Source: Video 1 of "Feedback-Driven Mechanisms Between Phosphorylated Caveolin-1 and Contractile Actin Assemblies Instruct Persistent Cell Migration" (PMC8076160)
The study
The authors use human osteosarcoma (U2OS) cells to ask how actin filament structures and caveolin-1 (CAV-1), the main structural protein of caveolae, affect each other and cell migration.

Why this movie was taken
It is part of the basic description of CAV-1 vesicles in living, otherwise untreated cells. One cell on fibronectin-coated glass co-expresses CAV-1-mEGFP (green, CAV-1 vesicles) and mCherry-actin (red, actin filaments). Single panel, one spinning disk confocal plane (100x objective); the authors say they focus on the cytoplasm rather than the bottom membrane. One frame per second for 200 s; the printed clock (min:s) runs 00:00 to 03:19. Arrows were added by the authors to point out chosen vesicles. The caption gives the bar as 5 µm, but the matching whole-cell figure uses 10 µm, so the scale is unsure. The file shows the whole cell although the caption refers to one boxed region, so a mix-up with Video 2, of the same figure, is possible.

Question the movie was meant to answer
Do CAV-1 vesicles move, and if so, how does their movement relate to the actin filaments?

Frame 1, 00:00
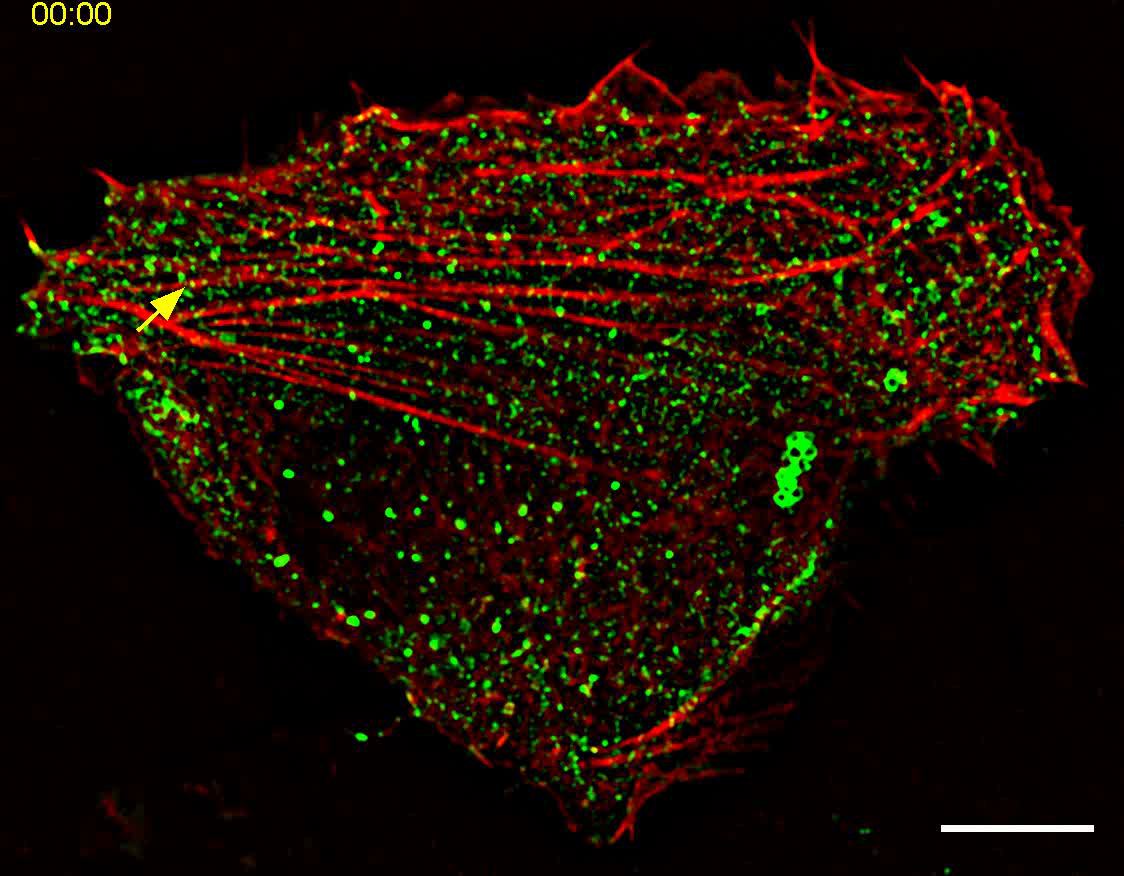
This U2OS osteosarcoma cell is spread on fibronectin and held under tension by actin stress fibres, among which it keeps a large population of CAV-1 carriers. Caveolin-1, with cavins, shapes caveolae, the small membrane pits that buffer tension and sometimes pinch off as vesicles. From other work, caveolae can be tethered to stress fibres through linkers such as filamin A, while detached carriers travel along microtubules, which are unlabelled here. The movie asks which CAV-1 vesicles move, and whether actin bundles hold, guide or obstruct them.

At the start, mCherry-actin shows long bundles running the length of the cell and converging at one narrow, probably adhesive, end. The opposite end is broader, with shorter, crossing bundles and an actin-rich rim, and thin spikes project from several edges. CAV-1-mEGFP puncta fill the spaces between bundles, and some overlap them, though overlap in one plane does not prove attachment. Larger, more separated puncta lie in the bundle-poor cell body. Clustered CAV-1 rings with unlabelled centres are far too big to be single caveolae; they may be enlarged endosomes or coated lipid droplets, perhaps favoured by overexpression. The authors' arrow marks a vesicle near the converging fibres, but one frame cannot show whether it is moving.

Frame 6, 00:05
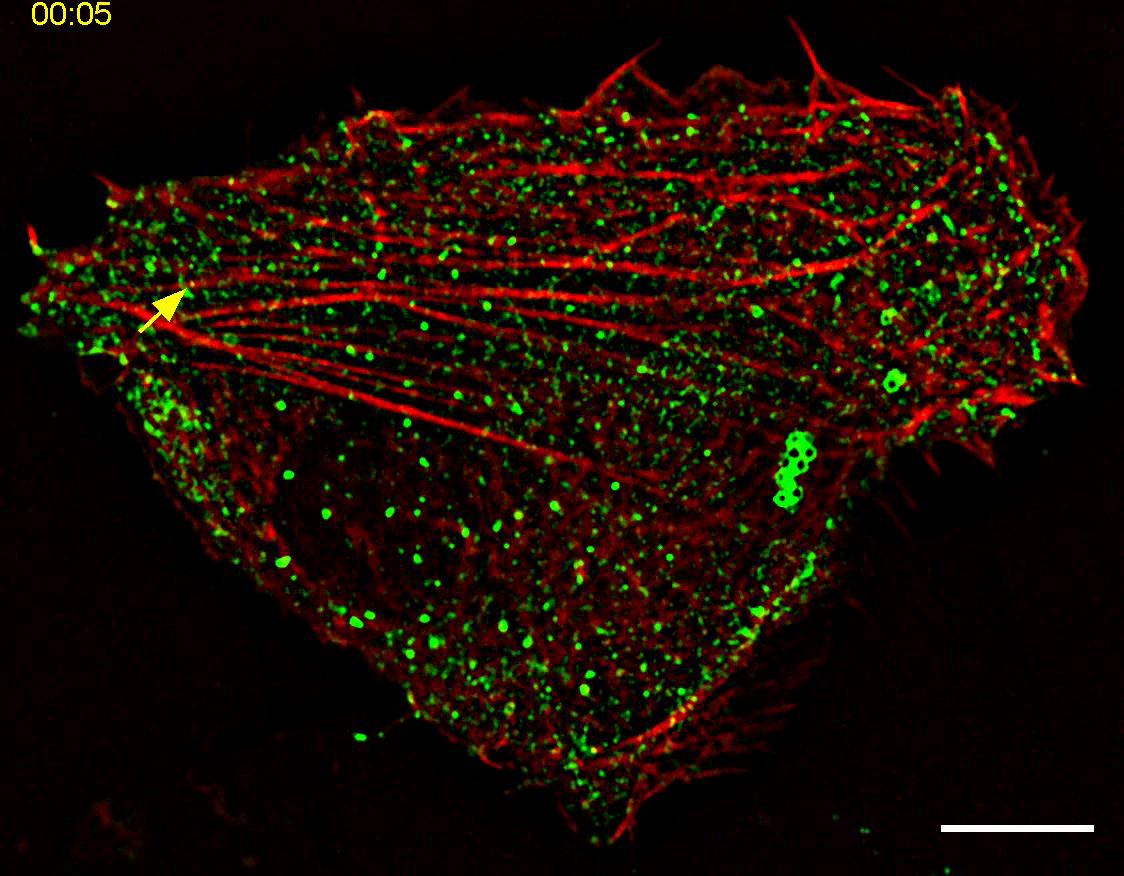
CAV-1 carriers in this cell are not all held alike. Just beneath the lowest long stress fibre, two neighbouring carriers part: one stays near the bundle while the other leaves it at a steep angle and enters the bundle-poor cell body. It covers about 2.5–3 µm, taking the bar as 10 µm, which the authors' companion clip of this same cell supports. Most of that comes in the first three seconds, at roughly 0.8 µm/s, and then it nearly stops. Such a brief, fast, directed run away from the fibre is probably a motor-driven step along an unlabelled microtubule, although a few seconds cannot exclude a diffusive excursion. Whether the pair was physically joined is unclear.

The vesicle marked by the authors stays on its actin bundle, shifting no more than neighbouring puncta jitter, which fits tethering or confinement. The clustered CAV-1 rings and most large puncta in the cell body also hold position, so sparse actin alone does not make a carrier mobile. The long bundles barely move in these five seconds, whereas thin peripheral actin spikes shift slightly, so the departing carrier was not dragged by a moving stress fibre.

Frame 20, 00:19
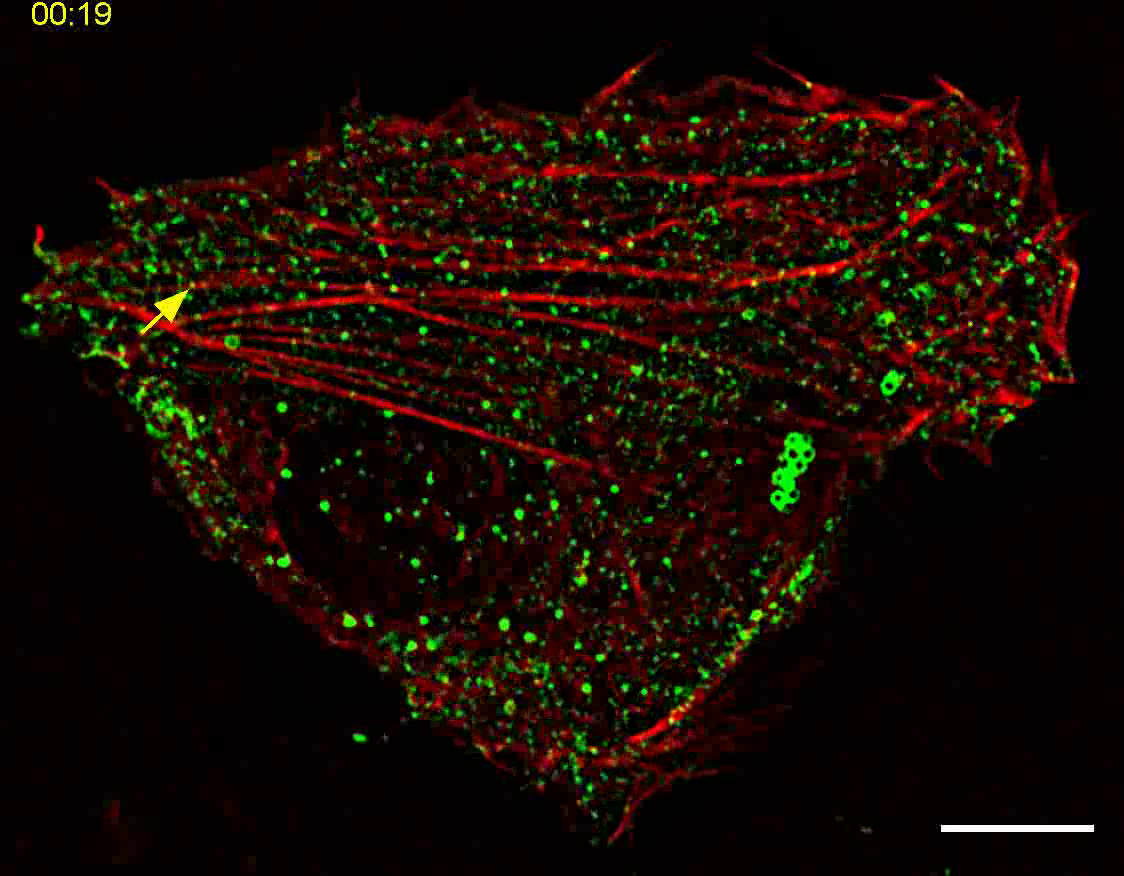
Over these 14 seconds the cell remodels its actin edge while two CAV-1 carriers near the lowest stress fibre keep travelling. The carrier that stayed beside that fibre earlier now leaves its place at about 00:11 and slides along the fibre's flank toward the narrow end, by 1.3–1.4 µm at 00:19. Its former neighbour, after pausing until about 00:11, goes another 1.1–1.3 µm deeper into the cell body. Runs broken by pauses suggest motors that engage intermittently, probably on microtubules, with the stress fibre perhaps acting as a rail or barrier for the first carrier.

Most other large puncta and the clustered CAV-1 rings stay within about a micrometre of where they were. The arrowed vesicle remains on its bundle. The bundles keep their arrangement but begin to creep sideways toward the cell body, by only 0.2–0.3 µm.

A long actin spike on the upper margin of the broad end leans toward the narrow end, slowly at first and faster after about 00:10, so that its outer part shifts roughly 3 µm. Retrograde actin flow, myosin pull at its base or loss of tip adhesion could tilt it. The smallest puncta cannot be followed reliably through the compression.

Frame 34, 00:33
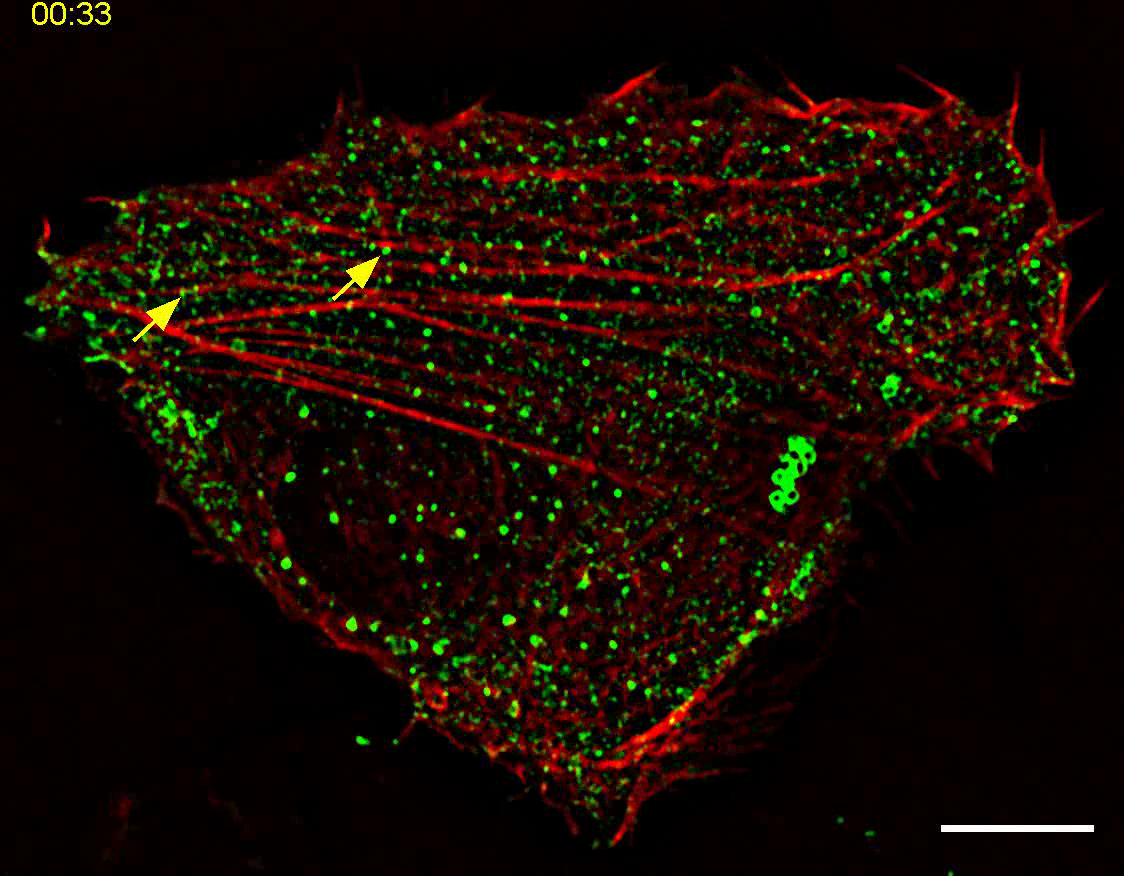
The cell shuttles one large CAV-1 carrier back and forth beside its lowest stress fibre while the two the authors mark stay on or next to actin. The shuttling carrier continues toward the narrow end until about 00:24, making roughly 3 µm since it set off, then turns, retraces 1.3–1.5 µm by 00:32 and turns again. Such reversals along one path suggest opposing motors, most likely on a microtubule running beside the bundle. Another large carrier nearer the converging fibres, parked until 00:24, shifts about 1.7–1.9 µm toward the cell's middle, with a quick step followed by a slow creep.

The newly arrowed vesicle, flagged from 00:30, has sat for at least 12 s where a thin transverse actin strand meets a long bundle; tethering or trapping in the mesh could each hold it there. The first marked vesicle stays on its bundle. Its arrow steps by less than a micrometre at about 00:31, but onto a second punctum lying close beside it, so the step does not show that the vesicle moved.

The bundles keep their arrangement while creeping inward by a few tenths of a micrometre. The broad end lengthens corner spikes, probably by filament polymerisation, and the earlier tilted spike shortens.

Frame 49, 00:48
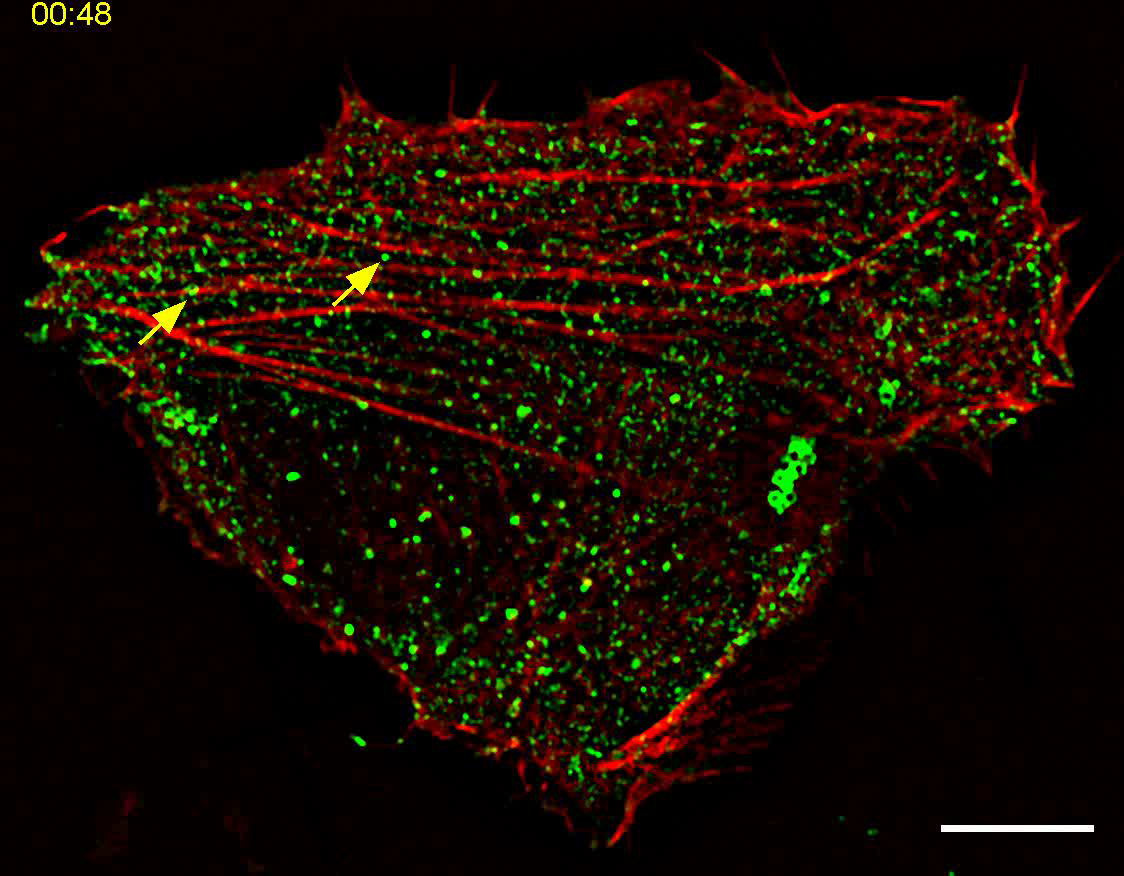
The cell's whole array of long stress fibres is creeping sideways toward the cell body, and the arrowed CAV-1 carriers go with it rather than staying fixed in space. By 00:48 the bundles have shifted about 0.5–0.9 µm since the start, while the CAV-1 ring row and the actin at the lower tip have hardly moved, so this is flow inside the cell. In U2OS cells, transverse arcs show smooth retrograde flow (PMC6281606), and myosin-driven contraction probably drives it here too.

The first marked vesicle has moved inward with its bundle by about 0.4 µm, as expected if it is attached or caged there. The second punctum beside it closes in from about 00:38 and overlaps it by 00:48. The vesicle at the strand-bundle junction drops about 0.5 µm off the bundle's flank at 00:46–00:48, which suits slack in a tether. The carrier beside the lowest fibre returns a little toward the broad end and then slides back about 1.3 µm toward the narrow end.

The upper margin remodels: one thick spike gives way to a broader actin-rich fold from about 00:40, and thin spikes lengthen nearby. Arp2/3-driven branching and formin-driven elongation probably produce these shapes.

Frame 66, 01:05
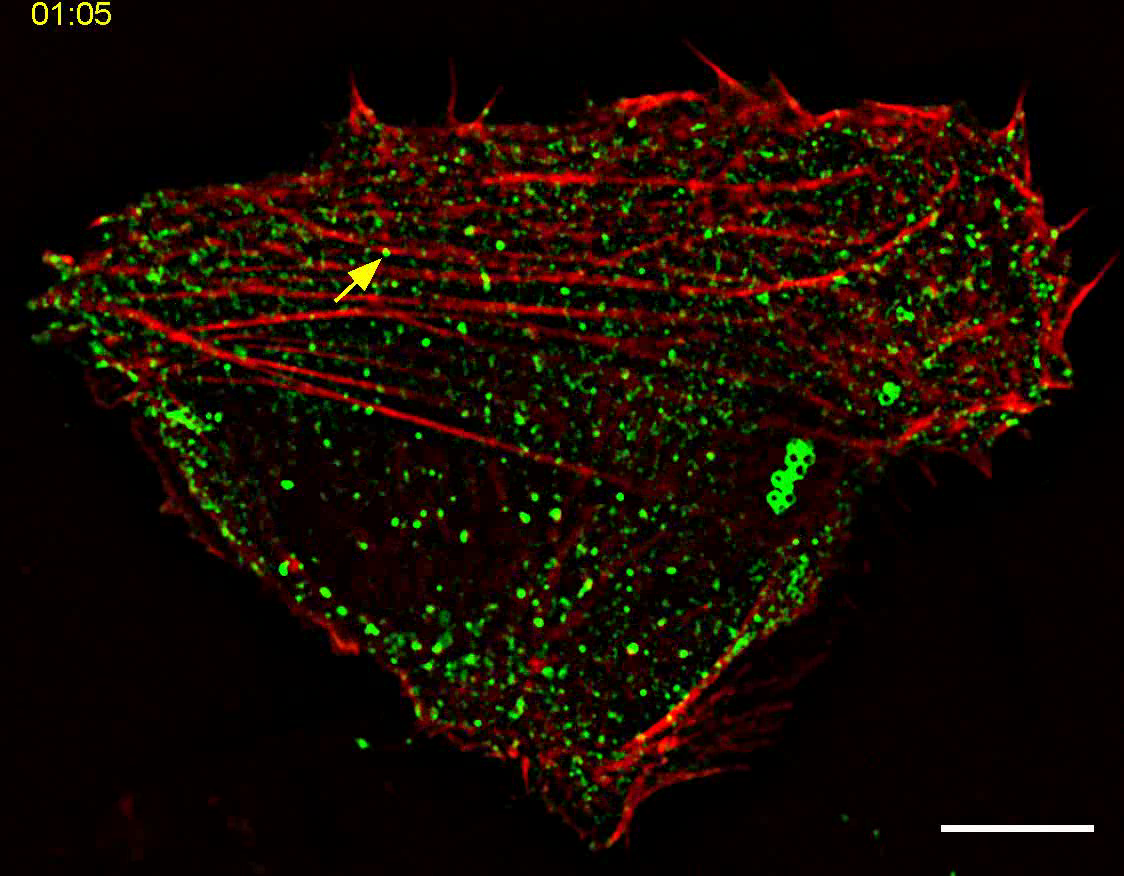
The cell keeps its second arrowed CAV-1 carrier on a short leash as the fibre it sits beside flows inward. After dropping into the gap, the vesicle edges back by about 0.3 µm while the bundle drifts a similar distance toward it, so by 01:05 the two are together again. This reunion weakens release from the fibre and favours a slack tether or a cage in the actin mesh. The other marked vesicle stays on its bundle and moves inward with it until its arrow disappears after 01:04; I cannot tell whether it left the plane.

The long row of CAV-1 rings stays put, but a smaller ring-like cluster in the broad end turns and moves about 1.7–1.9 µm outward, against the direction in which the nearby stress fibres drift. Motor transport is therefore likelier than carriage by actin for this one. Another small ring cluster close by hardly moves, so such structures behave independently.

The edge keeps turning over: the upper fold flattens into a thinner rim and the actin loop at the narrow end shortens, probably by depolymerisation or myosin-driven retraction, while the main stress fibres persist.

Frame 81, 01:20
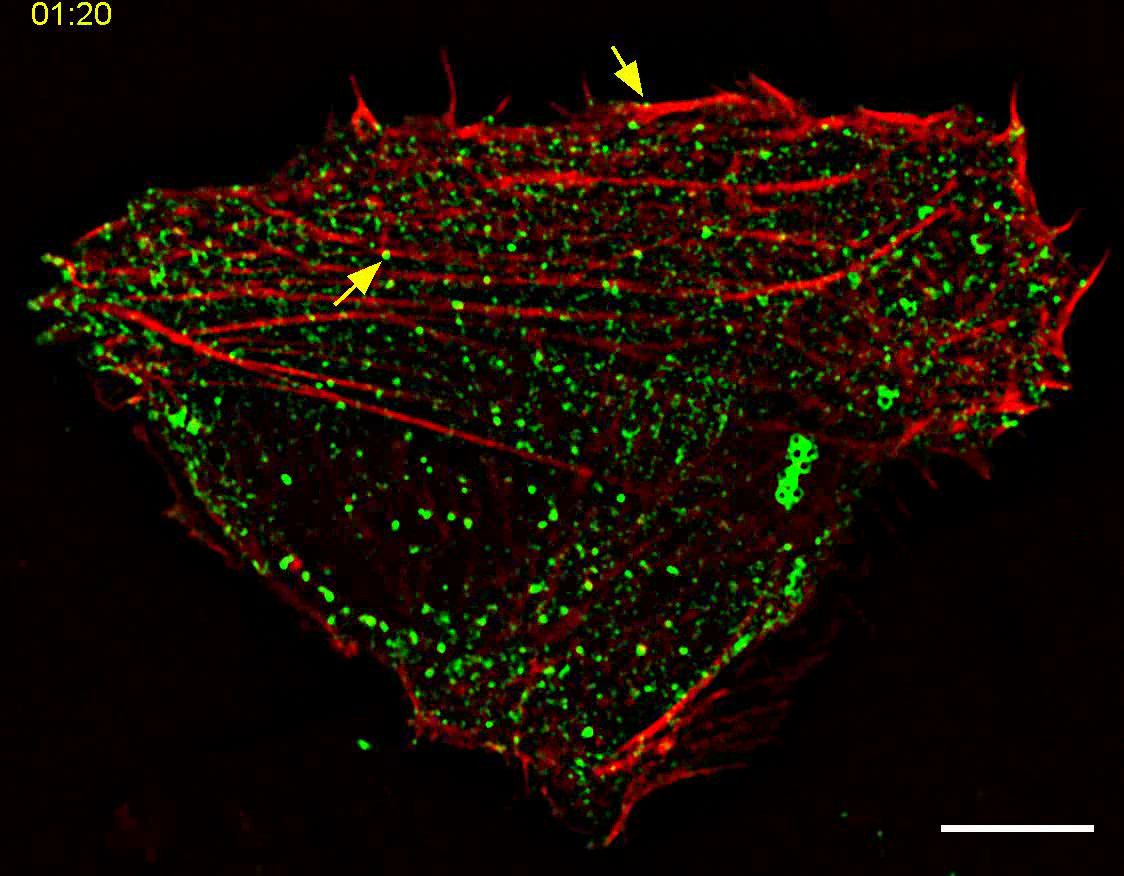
The cell rebuilds its upper actin edge, and a small CAV-1 carrier on that edge is carried with it. The long oblique spike there keeps its length until about 01:08, then collapses within a few seconds, and a thicker, more continuous actin bundle forms along the margin by 01:20. Loss of tip adhesion with myosin pull, or filament disassembly, could bring the spike down, and the surviving filaments are probably gathered into the rim. From 01:11 the authors mark a small carrier on this bundle. Over the next nine seconds it settles inward by roughly half a micrometre as the bundle does, which looks like passive carriage. A larger carrier just inside the rim stays put, so it is probably not attached to the moving actin.

The carrier at the strand-bundle junction makes another brief excursion: from about 01:12 it drops 0.6–0.7 µm off the bundle into the gap, stays there until about 01:19 and is back on the bundle at 01:20. A second departure and return to the same fibre strengthens the idea of a slack tether or cage. The row of CAV-1 rings straightens slightly without leaving its place. The inner end of the lowest stress fibre fades, through either local disassembly or a small change of focal plane.

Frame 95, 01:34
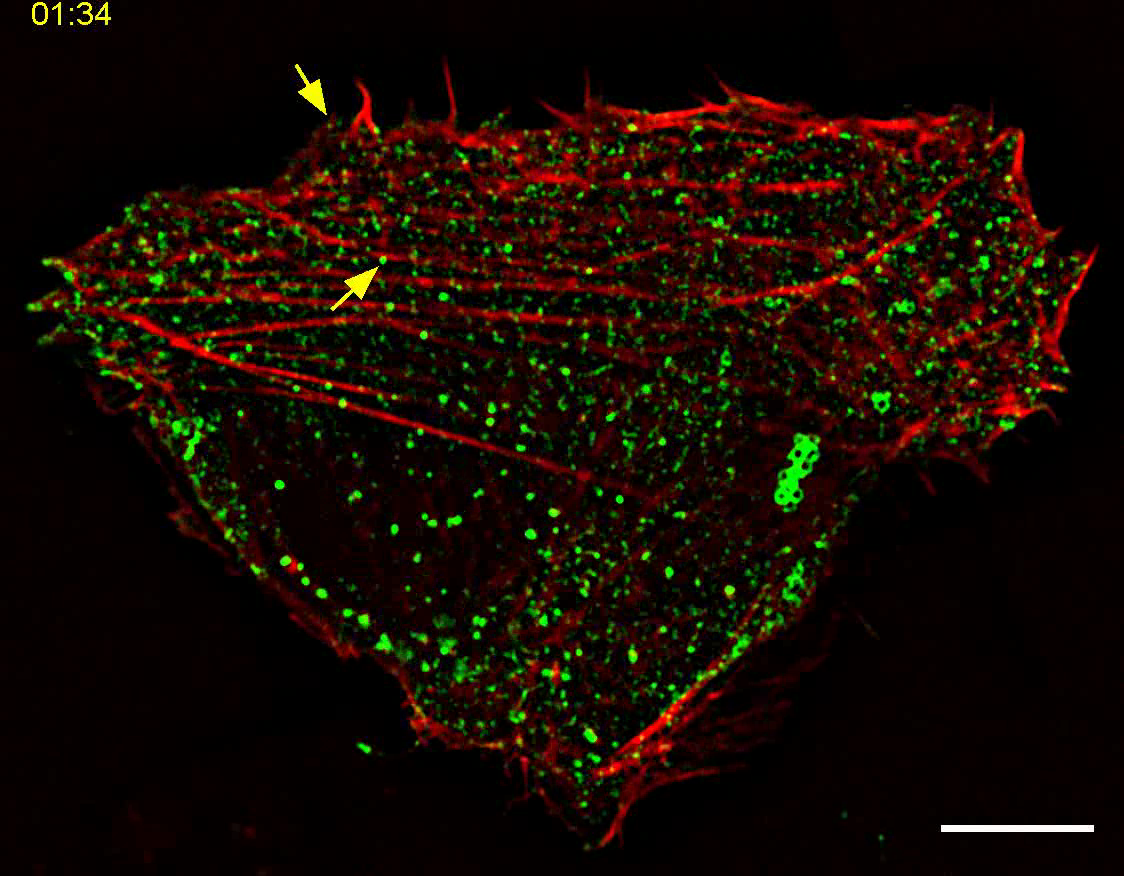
The cell pulls in part of its broad end while a bundle-associated CAV-1 carrier keeps riding its inward-flowing fibre. The upright spike at the upper corner keeps most of its length until about 01:24, then shortens by roughly 2.5 µm, leaving a blunt actin bundle. Loss of tip adhesion with myosin pull, or disassembly exceeding assembly, could explain this. The outer end of the upper stress fibre also recedes gradually, by up to a micrometre. Along the upper margin, one spike shifts toward the narrow end and a new oblique one appears.

The carrier at the strand-bundle junction wobbles by up to about 0.5 µm but stays on the bundle, which has now drifted nearly a micrometre since this vesicle was first marked. A larger carrier inside the changing upper rim holds its place despite the edge turnover. The CAV-1 rings also stay put. A newly arrowed carrier at the upper margin has been flagged too briefly to judge.

The inner end of the lowest stress fibre is faintly visible again, so its earlier fading was more likely a focal change than disassembly.

